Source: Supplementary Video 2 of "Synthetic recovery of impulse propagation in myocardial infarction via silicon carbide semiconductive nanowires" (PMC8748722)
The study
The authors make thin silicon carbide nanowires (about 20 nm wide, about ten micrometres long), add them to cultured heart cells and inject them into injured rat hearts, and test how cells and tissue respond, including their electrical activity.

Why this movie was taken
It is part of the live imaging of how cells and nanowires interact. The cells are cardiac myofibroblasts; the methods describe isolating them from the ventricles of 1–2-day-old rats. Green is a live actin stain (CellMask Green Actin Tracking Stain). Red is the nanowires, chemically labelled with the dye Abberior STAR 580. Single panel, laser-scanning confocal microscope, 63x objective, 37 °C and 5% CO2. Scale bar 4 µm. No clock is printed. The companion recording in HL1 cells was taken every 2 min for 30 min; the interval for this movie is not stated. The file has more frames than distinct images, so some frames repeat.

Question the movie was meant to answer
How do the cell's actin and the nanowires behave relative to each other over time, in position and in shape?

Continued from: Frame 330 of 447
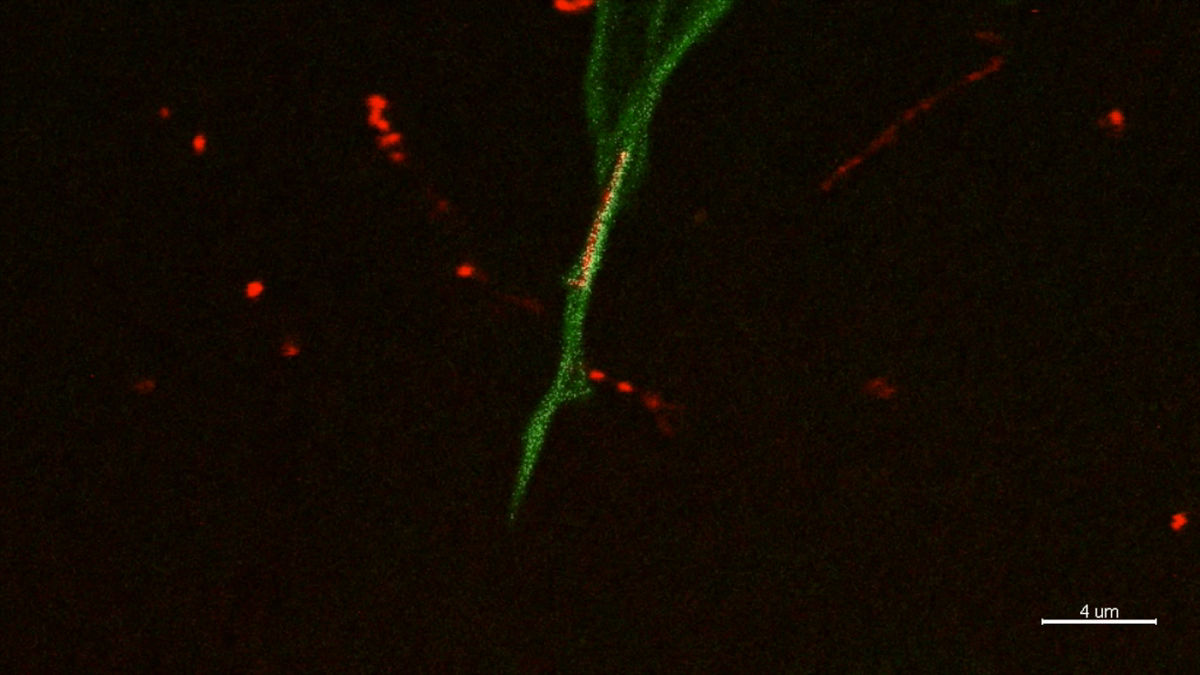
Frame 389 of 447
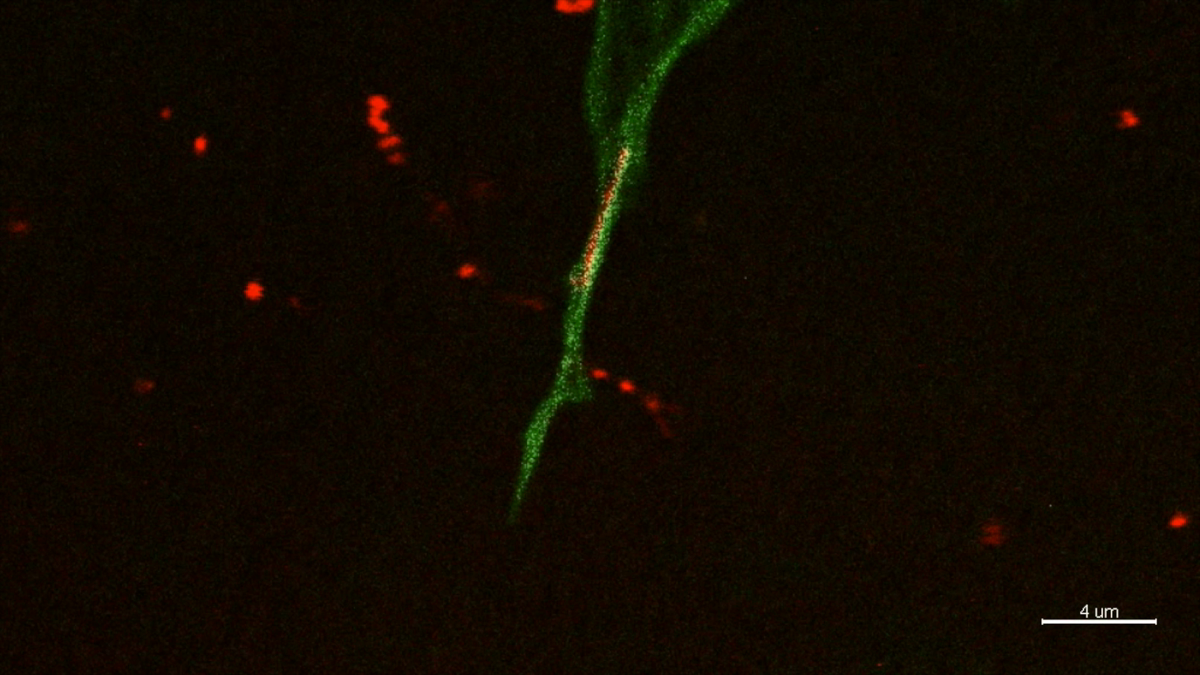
The myofibroblast carries its wire slightly farther inward through two more real steps, and a second set of wires now stays put beside the process. The held wire lies about 0.85 µm nearer the cell body than at the start, still straight and still under the brightest stretch of actin signal, while the tip holds. The broken chain, by contrast, keeps nearly the same layout on both sides of the strand, which rules out my earlier idea of one moving piece caught at successive scan lines. Its nearest bead remains within about 0.5 µm of the web, but segments several micrometres from visible actin are just as still, so the chain may be resting on the substrate and need not be attached to the cell. Meanwhile, the long curved wire leaves focus, and a bright clump appears and vanishes.

Beyond the web, the strand is slightly more sinuous, probably from slack or local remodelling. The actin bulge around the wire's outer end looks rounder, now with the spur inside it. The wire is being transported, but bending by actin is not shown.

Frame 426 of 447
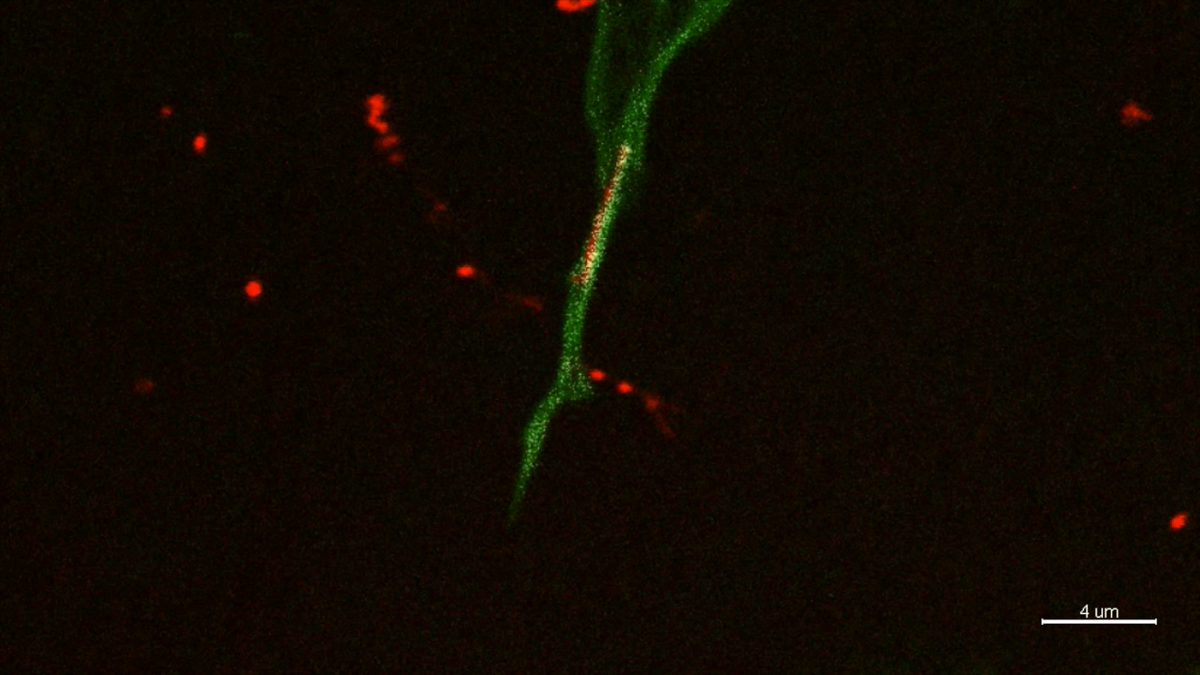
The myofibroblast still holds its wire along the actin strand after one more real step, now about 0.9 µm nearer the cell body than in the first scan. This step adds no more than about 0.1 µm, but it continues the same inward direction. At the wire's outer end, the rounded actin bulge flattens back toward the strand, and the spur, which has travelled in with the wire, stands out more clearly. A persistent kink or second wire fragment that has moved in beside a fluctuating ruffle fits best, although some faint off-cell pieces have dimmed or gone, so a focus change could contribute.

The strand bends a little more abruptly at the web while its tip holds, probably from local slack or remodelling between attachments. The wire stays straight, so this deformation is not visibly transmitted to it. The chain near the web also keeps its layout, without closing the gap or aligning with the strand. The data support lasting association and slow inward transport, but not bending of the wire by actin.

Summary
Cardiac myofibroblasts bundle actin into tension-bearing strands anchored by adhesions. Here several bundles feed one process, with a labelled wire (about 5 µm in focus) already aligned along it at frame 1. The cell kept that association through frame 426, across 15 scans; real elapsed time is unknown.

The wire travelled steadily toward the cell body. Both ends and the end spur moved about 0.9 µm after subtracting the drift of still off-cell pieces, roughly 0.06 µm per scan. The process tip stayed within about 0.3 µm, so the whole process did not retract. The wire kept its length and near-straight shape. Meanwhile the outer feeding bundle swung inward, the web gained actin signal, the strand between wire and web broadened, and the initially straight strand became kinked beside the web. Contraction or rearward actin flow probably carried the wire; membrane flow could too.

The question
The movie answers partly. In position, the wire stays with the strand but moves along it. A small actin bulge on the strand's flank stays in place: the spur starts about 0.7 µm beyond it and ends level with it, so the wire moves past that cortex. Yet from about frame 91 a brighter stretch of actin signal matches the wire's extent and shifts inward with it. The actin nearest the wire may therefore travel with it, although focus could contribute and the strand's individual filaments cannot be followed.

In shape, actin changes and the wire does not: the strand kinks beyond it, while the wire stays straight apart from its lasting end spur. Actin-driven bending is not visible. "MNB formation", as titled, is not directly shown, though actin enrichment along the wire may be part of what the authors mean. Initial capture preceded frame 1, and inside versus outside cannot be told.

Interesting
1. The wire moves inward although the tip barely does. In HeLa cells, viruses ride actin flow along filopodia and retraction fibres at about 2 µm/min, and blebbistatin stops them (PMC2518865). At the 2 min interval of the HL1 recording, this wire would move only about 0.03 µm/min, nearer the slowest lamellum flow in other cells (0.05 µm/min, PMC2535565). The movement is clear; cause and true speed are not. Photobleached marks on labelled actin, with and without blebbistatin, would test them.

2. Actin signal along the wire becomes about 1.5–1.8 times that of the strand just inward of it, having been nearly equal along the inner half at frame 1. Dye leak, judged from bare wires, is too small to explain it. Actin may assemble or be gathered along the wire, or the wire-bearing stretch may lie in better focus. Z-stacks with unlabelled wires would separate these.

3. The outer bundle swings inward by about 1 µm, half of it by frame 121, and the strand kinks at the web while the wire-bearing stretch stays straight. The cell edge may be contracting or losing adhesion, the web may be an adhesion pulling sideways, and the wire may splint the actin. The kink sharpened before the nearby chain of wires appeared. The shape changes are clear; the links are guesses. Paxillin imaging, laser-cutting the web and wire-free processes would test them.

